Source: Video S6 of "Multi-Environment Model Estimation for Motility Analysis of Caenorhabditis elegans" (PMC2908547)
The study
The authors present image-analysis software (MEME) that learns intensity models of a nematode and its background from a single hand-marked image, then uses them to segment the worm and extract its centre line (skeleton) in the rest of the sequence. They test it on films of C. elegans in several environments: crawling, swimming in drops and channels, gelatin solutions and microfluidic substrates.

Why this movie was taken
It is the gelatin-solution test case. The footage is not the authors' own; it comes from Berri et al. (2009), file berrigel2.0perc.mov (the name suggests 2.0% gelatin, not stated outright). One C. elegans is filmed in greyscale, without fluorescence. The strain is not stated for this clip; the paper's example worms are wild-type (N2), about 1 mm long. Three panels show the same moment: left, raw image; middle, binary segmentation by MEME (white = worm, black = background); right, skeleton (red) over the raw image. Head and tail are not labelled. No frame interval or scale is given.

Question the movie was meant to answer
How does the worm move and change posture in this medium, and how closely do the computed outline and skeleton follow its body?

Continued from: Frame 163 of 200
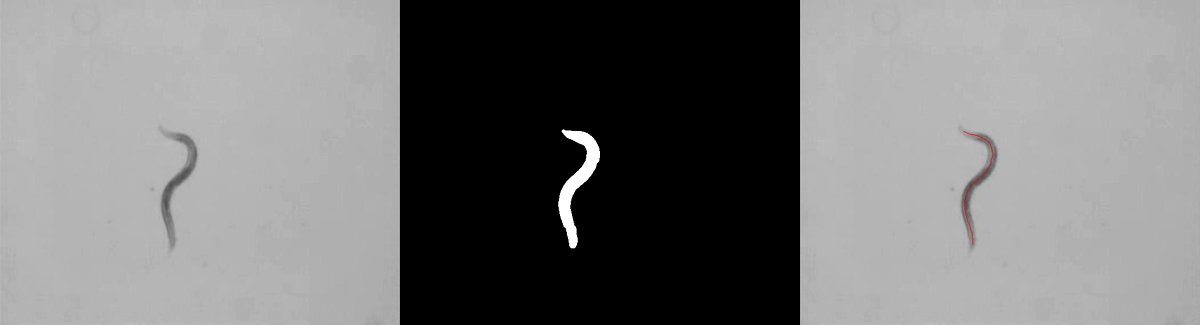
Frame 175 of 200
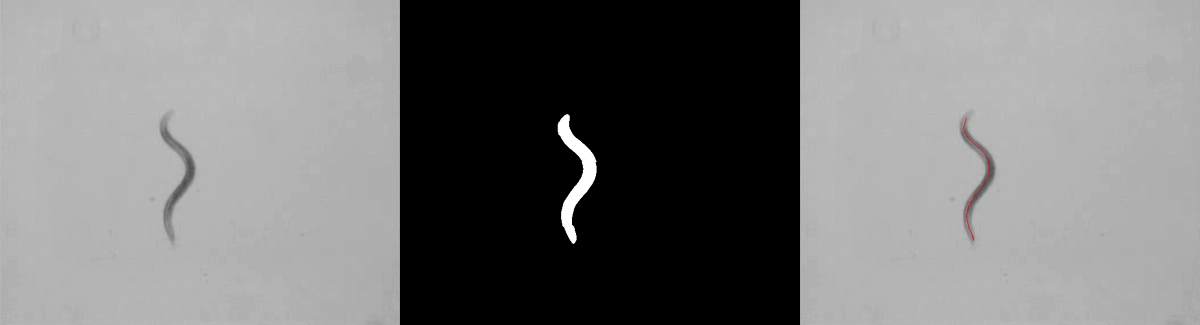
The worm is turning its newest switch of bending side into a full half-wave while its body threads through the two older bends. The presumed head swings forward from lying across the line of travel. Its small opposite turn then grows steadily into a clear curve, and the tip now points along the line of travel and slightly past it. The switch near frames 161 to 163 was therefore sustained, probably because the antagonist muscle band stays active and contraction is spreading into muscle just behind the tip.

The specks shift tailward by about 0.07 of a body length, mostly before frame 167, then stay still. The middle bend moves with them to within about 0.01; the first shifts roughly 0.03 to 0.06 farther, partly because its crest reshapes as the head swings. Relative to the gel, the head advances by about 0.17 and the tail by 0.11, so thrust remains low-slip. The tail's last counter-curve fades by about frame 172, ending that half-wave, and the tail slides into the rear bend.

The mask and skeleton now capture the head curve better, though both pale tips remain shortened.

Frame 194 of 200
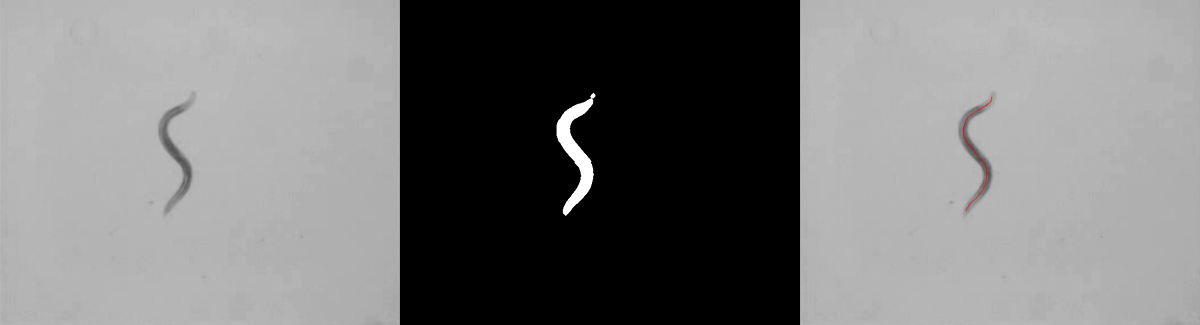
The worm completes one half-wave at its presumed head and starts the next, while its tail finishes the oldest. The leading tip keeps swinging toward the same side until it lies almost square across the line of travel around frames 181 to 188. It then tilts forward and from about frame 190 turns the opposite way, so the antagonist muscle band has probably taken over there. This gap of about 27 frames keeps the average half-cycle near 29.

The specks barely move and the first and middle bends stay with them, while both ends advance by roughly 0.2 of a body length, the head partly sideways. At that pace, a full cycle would carry the worm about 0.6 of its length, close to the spacing of same-side bends, as expected for crawling without slip, in which speed equals wavelength times frequency (PMC2430527). The tail slides into the rear bend, which flattens almost completely.

The mask catches the upturned head tip only as a bead; the skeleton follows part of it.

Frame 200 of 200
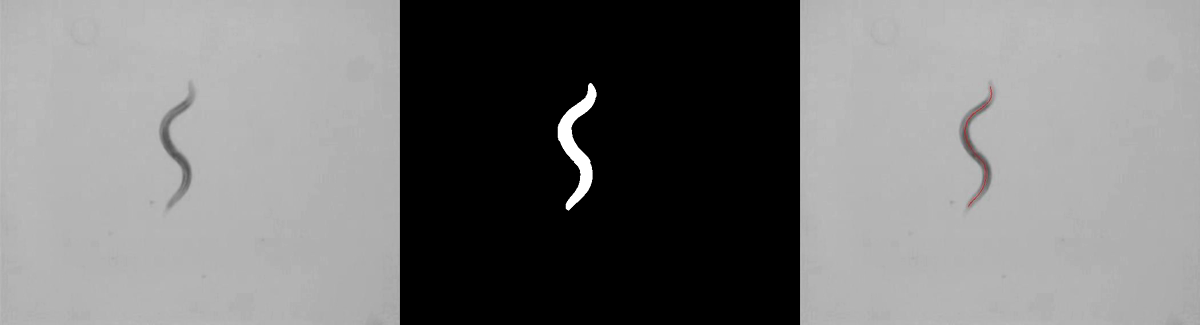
The worm is sustaining the switch it made at its presumed head near frame 190, while its body keeps sliding through the bends behind. The small opposite turn grows until the tip points along the line of travel and just past it. The newly active muscle band has therefore probably kept contracting and is recruiting muscle slightly farther back.

The specks and both older bends stay almost still, while the head advances by roughly 0.07 and the nearly straight tail by about 0.03 of a body length, so thrust is still low-slip.

Across the film the same end has led through seven switches, about three full cycles. That end is pale over about the first seventh of the body, before the dark gut begins abruptly, while at the trailing end the darker contents reach almost to the tip. A gut-free front of this length fits the pharynx region. Bending is also strongest just behind the leading tip, as known for forward-moving worms (PMC8560089). "Head" is therefore now well supported, though no pharyngeal bulb is resolved.

The mask's bead merges into a full-width head curve by frame 197 and the skeleton follows it, but both still shorten the pale tips.

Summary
The worm crawls by making a bend at its leading end, very probably the head, and feeding its body through it. Dorsal and ventral body-wall muscle presumably contract alternately, with bends passed backward by motor neurons and stretch feedback, as known from other work (PMC8560089). Against the specks in the gel, the body moves forward along its own path at about 0.01 of a body length per frame, nearly as fast as the bends travel back along it. Each bend slips backward by only about a tenth of a body length during its whole passage. The gel therefore probably resists sideways push and turns the wave into thrust.

The leading tip switches side near frames 16, 49, 78, 105, 131, 163 and 191, about 29 frames per half-cycle (range 26 to 33). Each new curve grows into a half-wave while an old one runs out at the tail. Low-slip threading lasts throughout. It is clearest from frame 34 to 81 and 167 to 200, when the gel is almost still in the image. Much of the apparent tailward movement before frame 26 and between frames 81 and 167 belongs to the stage, gel or camera. The worm gains about 1.6 body lengths in all and does not change travel direction.

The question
The movie answers the posture question clearly: the worm keeps a crawl-like waveform and moves along its own track (frames 54, 75, 175 to 194). The wavelength measured along the body averages about 0.6 of its length (0.54 to 0.72), with same-side bends just over half a body length apart in a straight line. It answers movement only partly. Without scale or frame interval there is no real speed or frequency, and image drift must be subtracted. Head identity rests on a pale, gut-free leading seventh of the body, the strongest bending just behind it and three cycles of steady leading, not on a resolved pharynx.

The mask and skeleton follow the midbody and every large bend well. They miss on average 3 to 4% of the body at each tip, and up to about 9% at the tail when it is cut squarely (frames 114 to 157), which hides real tail curvature near frame 141. They catch early head turns late or as a bead (frames 163, 194). Small steps in the mask edge stay fixed in the image as the worm slides past, so they are artefacts. With no hand-traced reference, accuracy was judged against a second outline traced from the raw images.

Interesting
1. Longer half-cycles may make deeper bends. Just behind the head, half-waves lasting about 30 to 33 frames usually bend more than those lasting 26 to 27 (compare frames 54 and 114), although the one from frames 163 to 191 was deep and fairly short. Head contraction time may set the amplitude that the body then copies. Confidence is low to moderate, with six half-waves from one worm. Test: curvature maps from many worms, with optogenetic shortening of head contraction.

2. One bending side may last slightly longer: 33, 27 and 32 frames against 30, 27 and 27. Farther back the difference shrinks to about one frame, so confidence is very low. A pale notch that stays on one flank just behind midbody could be the vulva; if so, the longer bends are dorsal. Test: confirm the vulval side at higher magnification, film longer, and image calcium in dorsal and ventral head muscle.

3. The front of the body bends slowly and straightens quickly. Between 0.1 and 0.3 of the body, curvature takes about 17 frames to build and 12 to fall, in five of six half-waves, while the midbody is nearly symmetrical. Other work found the same asymmetry and explained it by a relaxation oscillator in which stretch feedback switches the active muscle side at a threshold (PMC8560089). This worm fits that idea, but one worm cannot test the mechanism. Confidence is moderate for the asymmetry and low for its cause. Test: measure rise and fall times across gel concentrations, and inhibit head muscle briefly at set phases.

